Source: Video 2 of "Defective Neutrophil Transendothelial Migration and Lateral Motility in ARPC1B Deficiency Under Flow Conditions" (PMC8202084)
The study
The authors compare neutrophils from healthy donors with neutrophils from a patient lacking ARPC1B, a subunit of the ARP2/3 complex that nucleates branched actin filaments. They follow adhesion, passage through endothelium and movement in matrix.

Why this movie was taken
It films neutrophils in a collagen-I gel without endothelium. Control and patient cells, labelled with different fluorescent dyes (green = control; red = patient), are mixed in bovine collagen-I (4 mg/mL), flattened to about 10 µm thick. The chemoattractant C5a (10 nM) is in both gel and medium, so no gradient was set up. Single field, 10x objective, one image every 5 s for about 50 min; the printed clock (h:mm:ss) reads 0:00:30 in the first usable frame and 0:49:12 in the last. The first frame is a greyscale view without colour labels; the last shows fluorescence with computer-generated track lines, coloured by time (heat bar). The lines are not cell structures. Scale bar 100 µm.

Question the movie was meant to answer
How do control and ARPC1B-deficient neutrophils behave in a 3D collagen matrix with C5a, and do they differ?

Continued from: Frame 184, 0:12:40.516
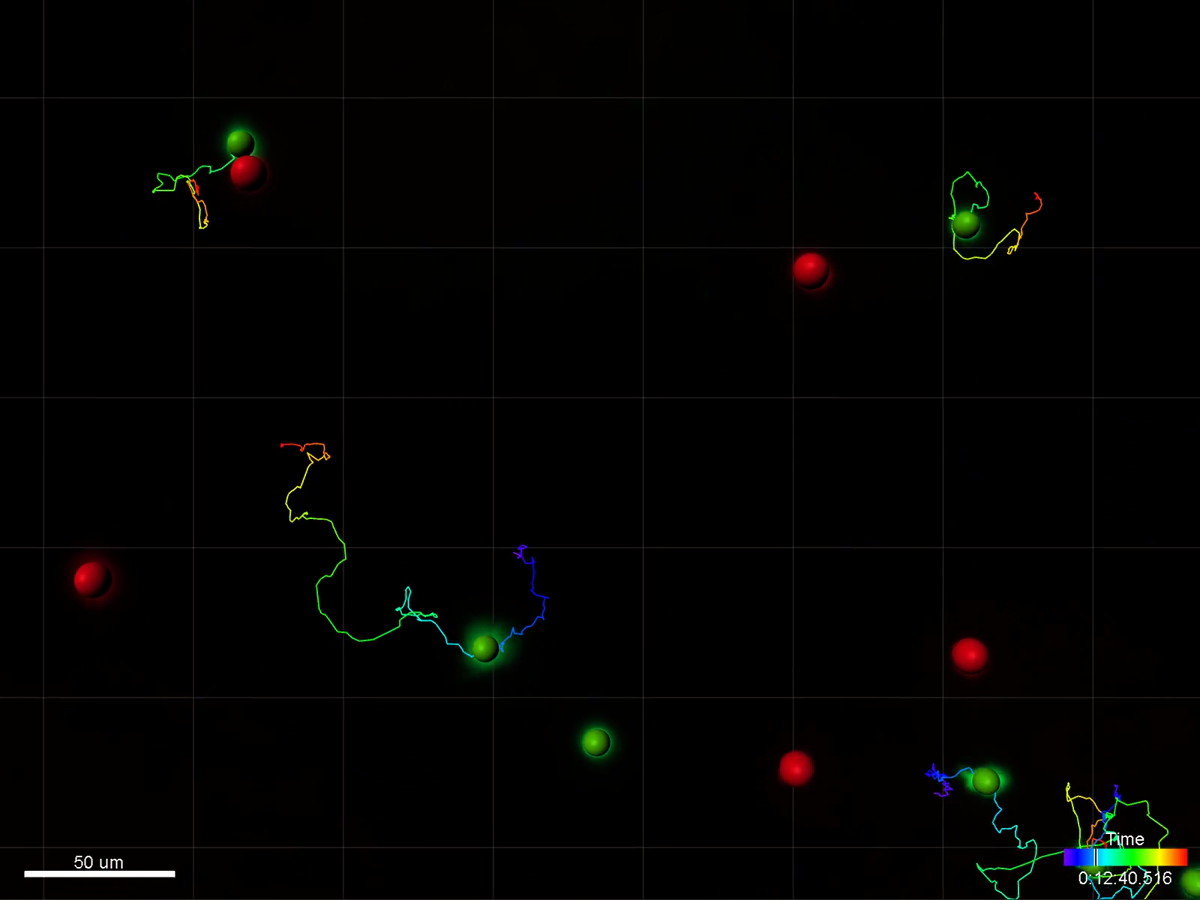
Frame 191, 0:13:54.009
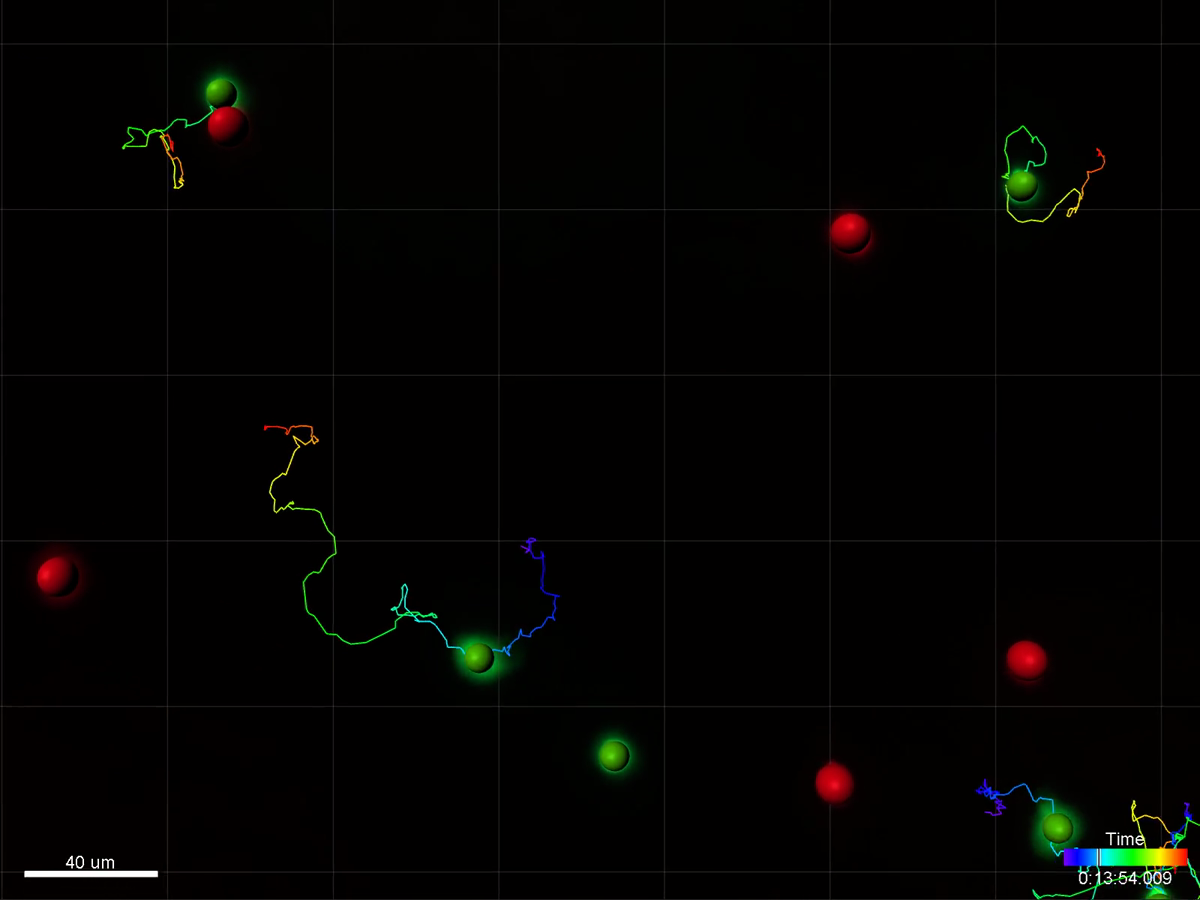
Among the healthy-donor neutrophils in view, one does most of the moving. Near the former lower contact site, it crawls about 10 µm in 73 s (roughly 8 µm/min), bending from sideways to almost straight along its new direction. As it turns, its dye trails behind the marker along the path just travelled, which suggests a rear still being pulled through the pore behind a redirected front. With no gradient set up, a new Rac–ARP2/3 front or an easier gap between fibres probably sets the turn; body dye cannot tell which.

The control on the U-shaped path slows to about 3 µm near its bend, again pausing between bursts. The other three trackable controls, including the one in the upper contact, shift no more than about 1 µm. The paths of two show that they will travel later, so inactivity at this age is often reversible in controls, but the round one below the U-shaped path displays no visible path. Sustained arrest may therefore also occur in healthy cells. All five patient cells also remain within tracking error, extending their arrest to almost 14 minutes without revealing its cause.

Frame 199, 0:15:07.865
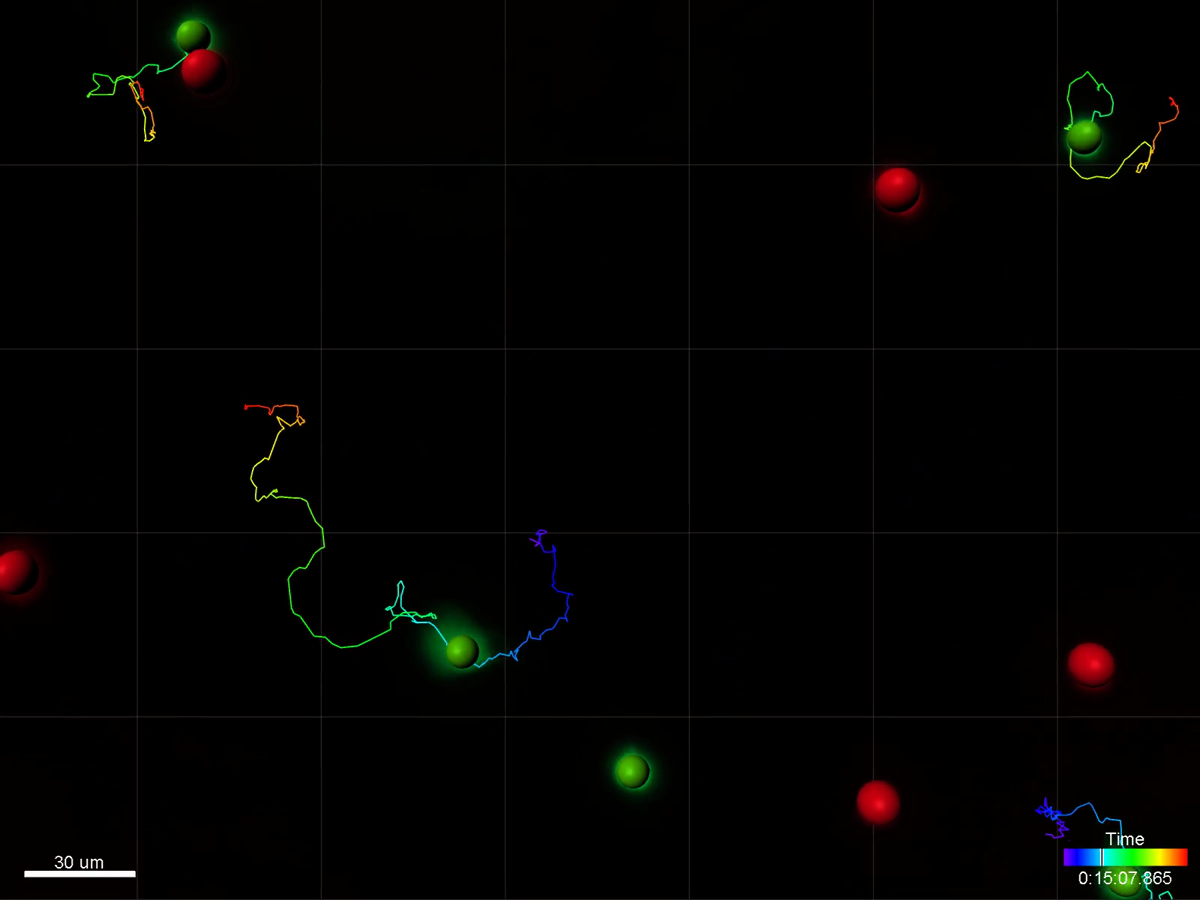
The healthy-donor neutrophil on the U-shaped path has regained its stride. After slowing near the bend, it advances about 6 µm in 74 s (roughly 5 µm/min) and turns onto the next limb of its path. Its dye first trails behind the marker, then spreads mainly ahead, along the route it will take. This suggests that cytoplasm moves into a new front before the rest of the body follows, probably by Rac–ARP2/3-driven protrusion, although dye blur cannot show actin. The control near the former lower contact also continues, covering about 8 µm as it leaves view.

The other three controls in view, including the one in the upper contact and the round one below the U-shaped path, stay within about 1 µm. All five patient cells remain within tracking error, so the genotype difference is still in how many cells move, with viability unresolved.

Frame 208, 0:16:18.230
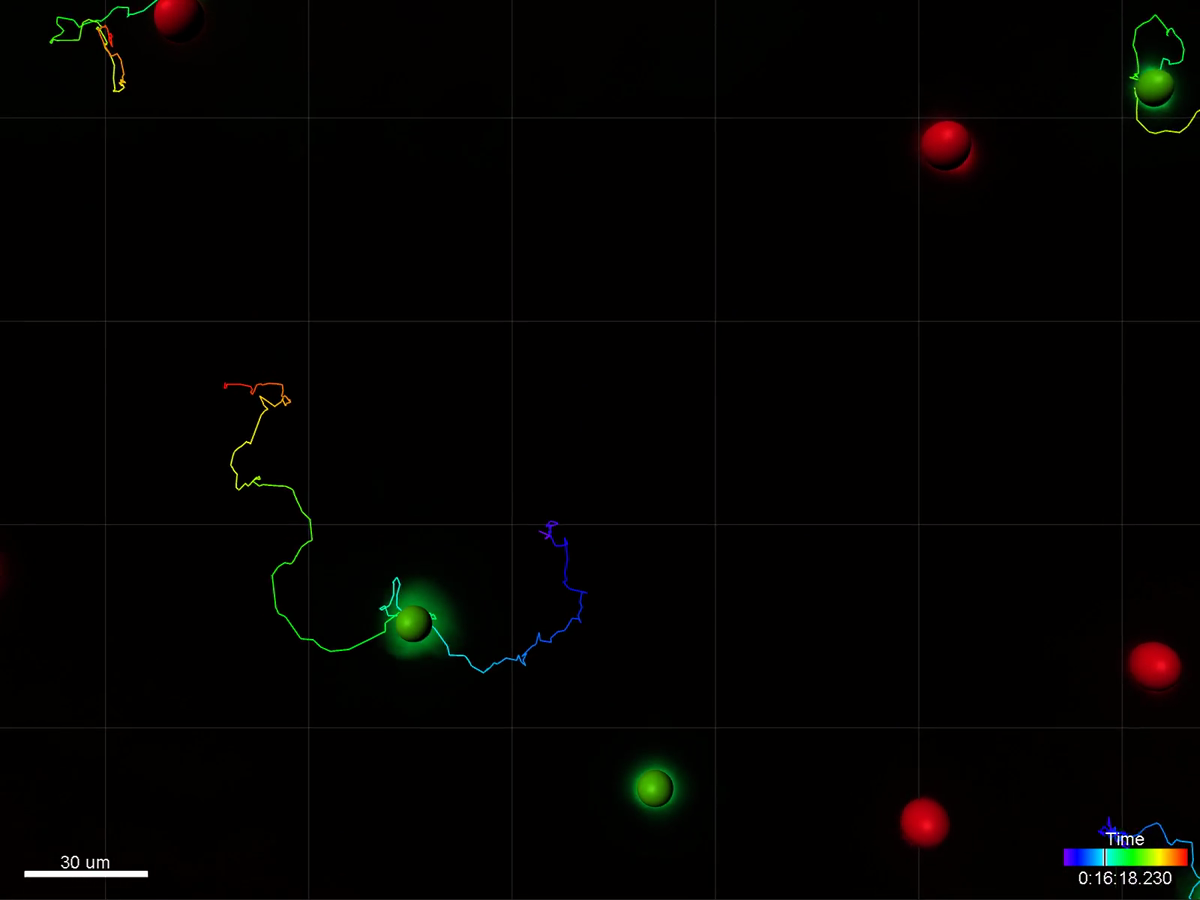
The healthy-donor neutrophil on the U-shaped path now makes its fastest sustained run recently, crawling about 15 µm in 70 s (roughly 13 µm/min). Its steps are uneven: between successive images, about 15 s apart, it gains anything from about 2 to 6 µm, with the largest step just before 15:46. Its dye initially lies mainly ahead of the marker but ends up spread broadly around it, consistent with the body catching up with its front. The long step could reflect the nucleus passing a tight pore as myosin II contracts the rear, though neither is visible. The cell has reached a part of its track that soon doubles back, so this polarity may be short-lived.

The other two controls still in view move no more than about 1 µm. Four trackable patient cells also stay within about 2 µm, extending their arrest beyond 16 minutes. With only one mover left in view, this interval shows what a healthy cell can do, not a population rate.

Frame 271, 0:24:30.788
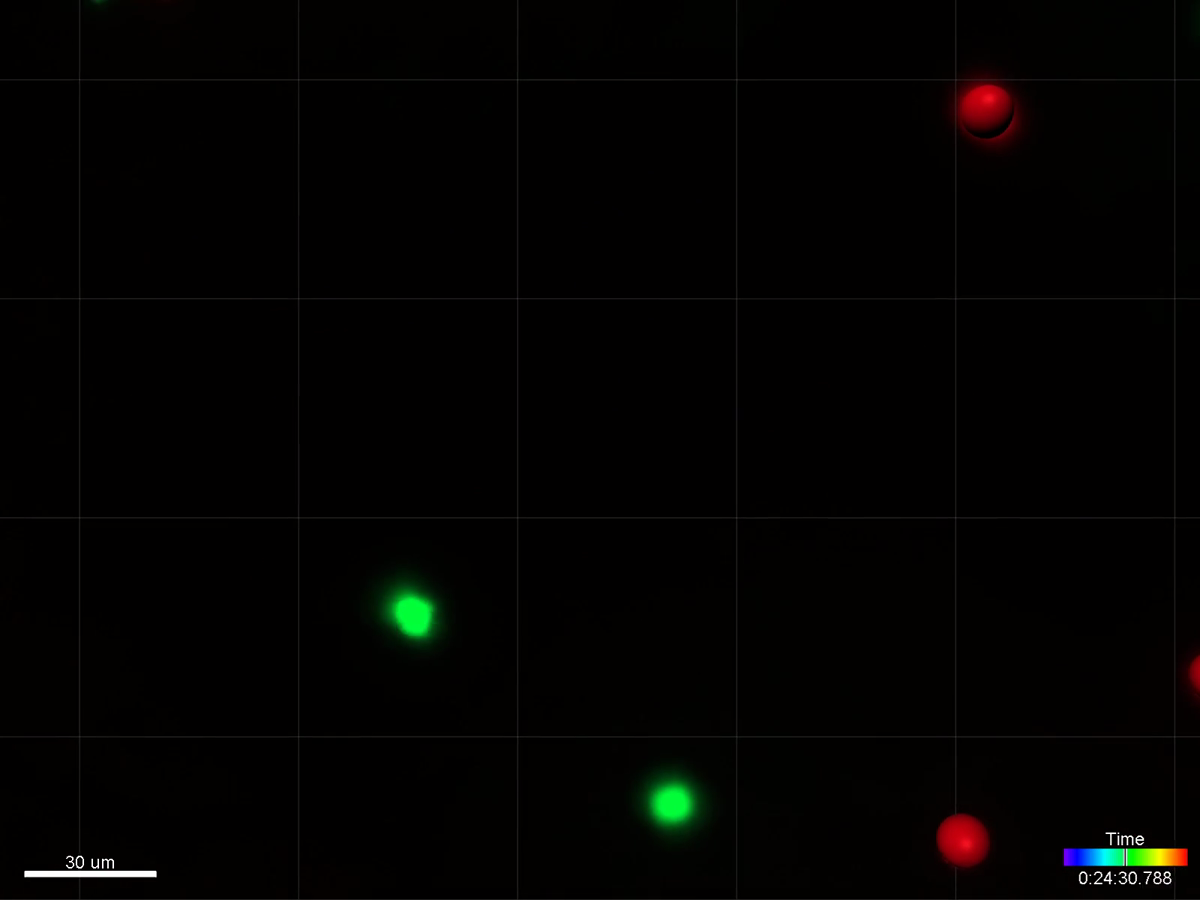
The healthy-donor neutrophil on the U-shaped path stays motile but keeps losing its direction. It crawls about 12 µm into a side excursion by 17:44 and backs out along almost the same route by about 20:20. It then moves about 11 µm toward ground it had already crossed by 23:12, before turning back again. After roughly 8 minutes it is only about 2 µm from where it began, so net displacement badly understates its activity. This confirms that its polarity was short-lived. Returning along one route suggests a tight collagen pore blocked the nucleus, after which a new Rac–ARP2/3 front probably formed elsewhere; uniform C5a gives no cue to restore the old heading.

With its marker removed, this cell's dye is angular with a blunt lobe at 23:12 and more compact after reversing, consistent with one front collapsing. The non-moving control below it is smoothly round, so it probably has not polarised. Both patient cells still fully in view shift less than 1 µm: their arrest now exceeds 24 minutes without even such failed excursions.

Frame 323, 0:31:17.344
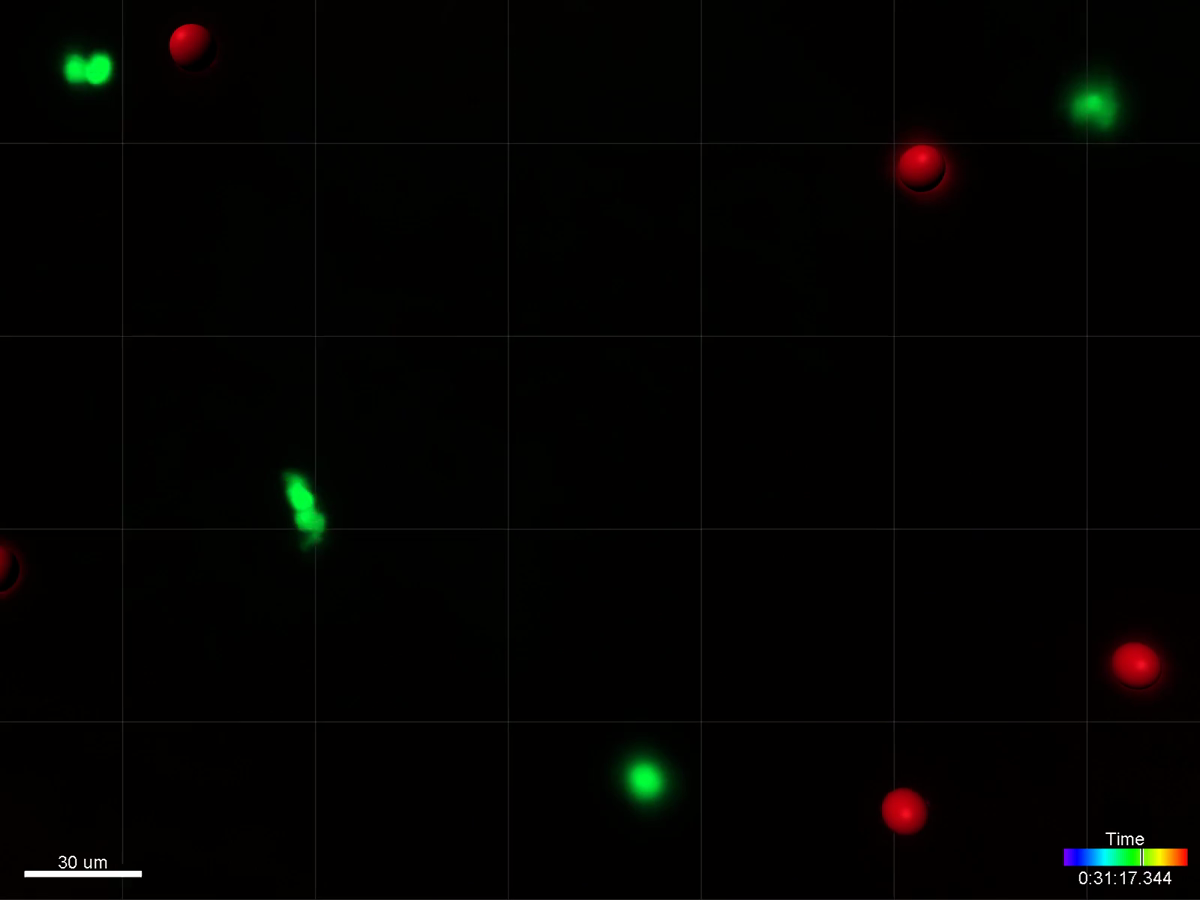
The healthy-donor neutrophil on the U-shaped path now leaves the area it had been retracing. It runs about 20 µm at roughly 9–10 µm/min, turns sharply around 27 minutes, then winds onward, veering again near 28:40 and 30:30 without going back. It covers roughly 60 µm of path and about 40 µm net, with no gradient restored, so it probably found a passable pore route that its front follows from bend to bend. At 27:54 its body is stretched, with a thin tail behind; by 30:07 it forks, as if fronts compete. It ends about 20 µm long and pinched in the middle, probably squeezing between fibres, perhaps with its segmented nucleus.

A control returning to view lies about 30 µm from a patient cell, probably its upper-contact partner, which it must have left while out of view. From about 30 minutes it has begun to move back, closing the gap by about 5 µm, and it too becomes two-lobed.

The round control below the path and both continuously visible patient cells stay within about 1 µm. Patient arrest now exceeds 31 minutes, but the still control shows that arrest alone does not prove ARP2/3 loss is the cause.

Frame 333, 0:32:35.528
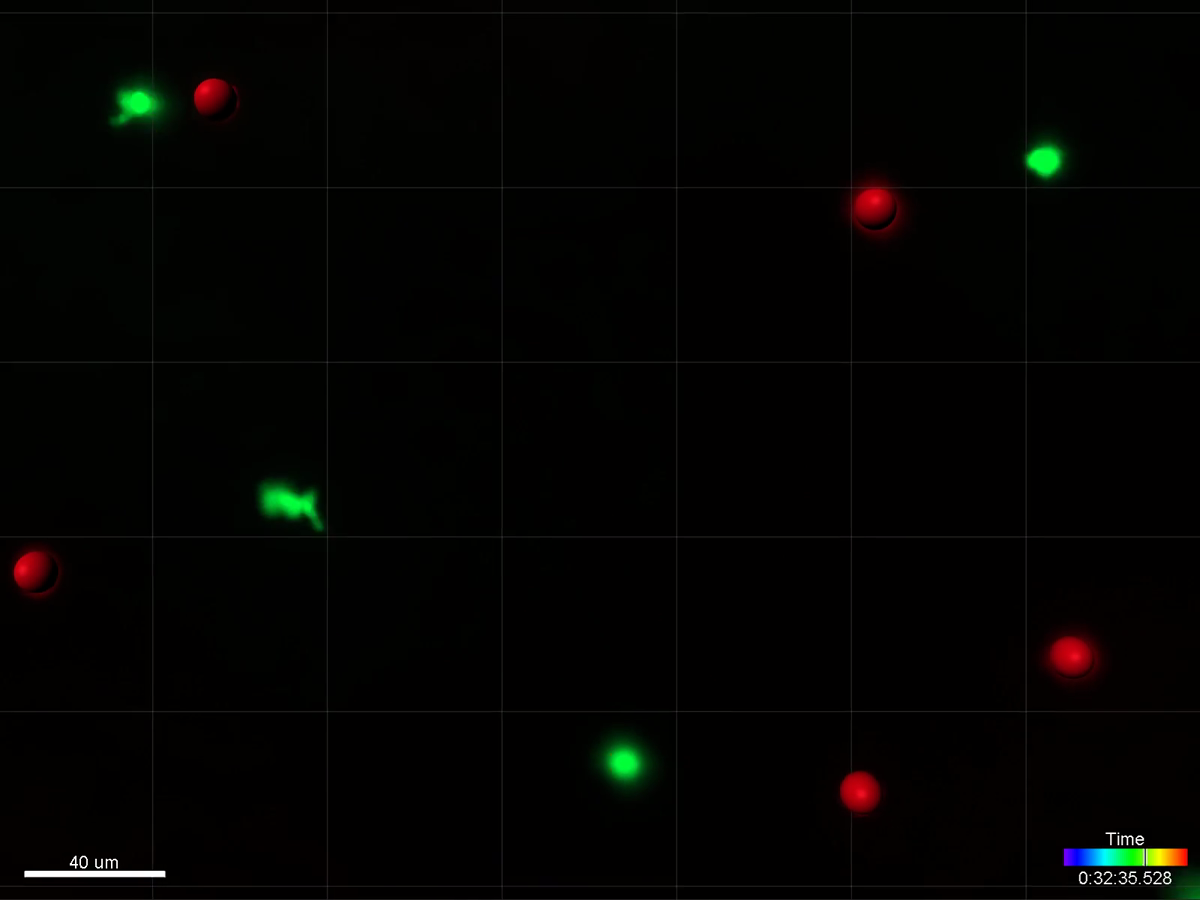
The motile healthy-donor neutrophils are now rebuilding their fronts without a fixed heading. The control that left the U-shaped path first gathers into a rounded body with a thin tail, then pushes a short lobe sideways by about 31:40. The lobe lengthens as the body follows, about 10 µm in 78 s, while the narrow tail keeps its old direction. This order suggests that a new front, probably Rac–ARP2/3-driven, redirects the cell before RhoA–myosin contraction can pull in the rear.

The control that had left its patient neighbour keeps heading back, gaining about 6 µm toward it with its tail trailing. This could be a random turn under uniform C5a; one approach does not show attraction. Another control, at the upper right, goes from blurred and lobed to compact and sharp while moving about 4 µm, probably retracting lobes and shifting in depth too.

All five patient cells and the round control remain within about 1 µm. The patient cells therefore show neither net travel nor visible redirection, still without separating an ARP2/3 defect from poor viability.

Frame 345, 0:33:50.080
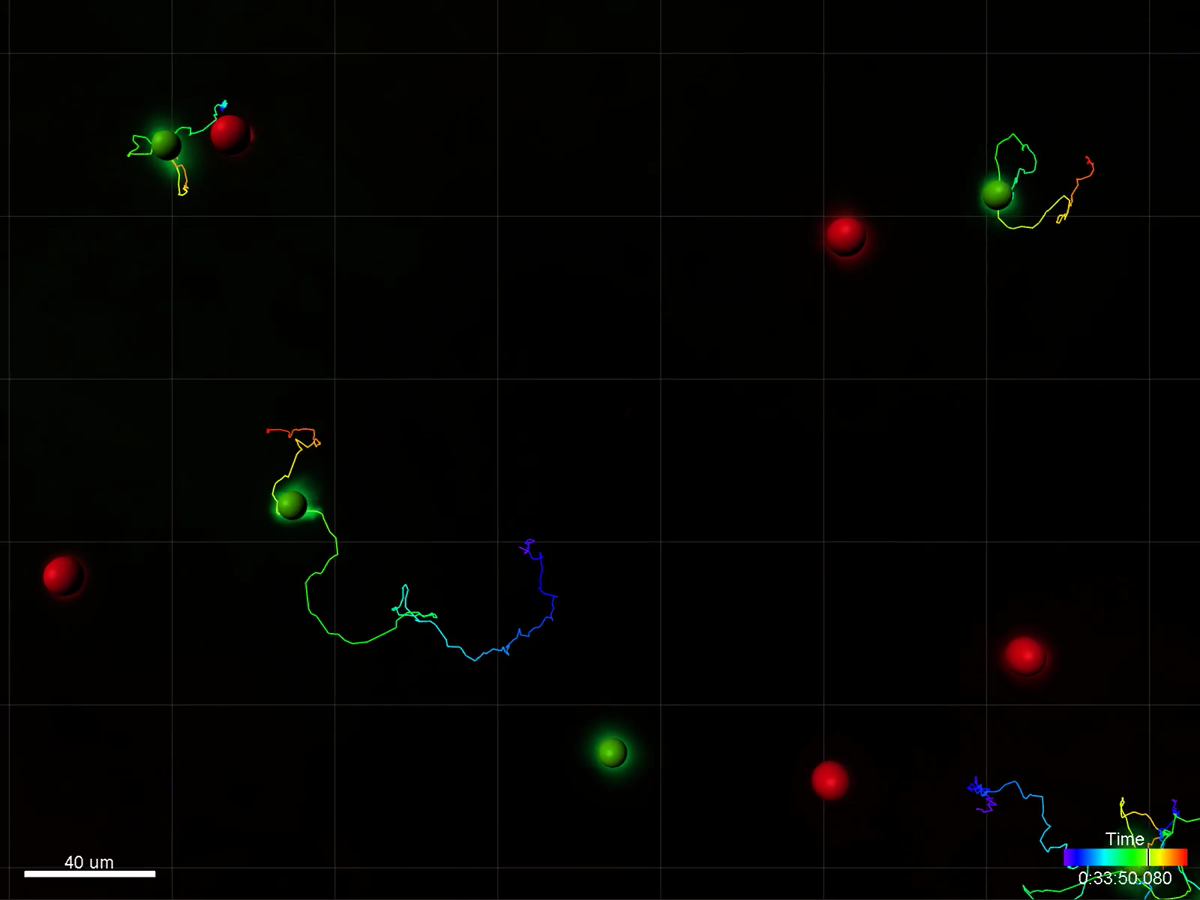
The healthy-donor neutrophils are pausing and reorienting rather than running, another slow phase of the stop-and-go crawl expected when fronts are rebuilt without a gradient. Over 75 s, the control that left the U-shaped path shifts only about 2 µm, close to error now that its marker is back. Its dye still trails toward its old route, while the track ahead bends away, so its rear probably has not been fully pulled in.

The control nearing its patient neighbour gains only about 3 µm, and its dye now extends sideways along its coming path. It is apparently forming another front, and that turn argues against sustained attraction. Its track starts beside this patient cell, supporting its identity as the former upper-contact partner. The upper-right control moves about 2–3 µm, closing a loop that leaves little net gain.

All five patient cells and the round control stay within about 1 µm. A short pause therefore looks alike in both genotypes; only the patient cells' lasting arrest separates them from the motile controls, its cause still open.

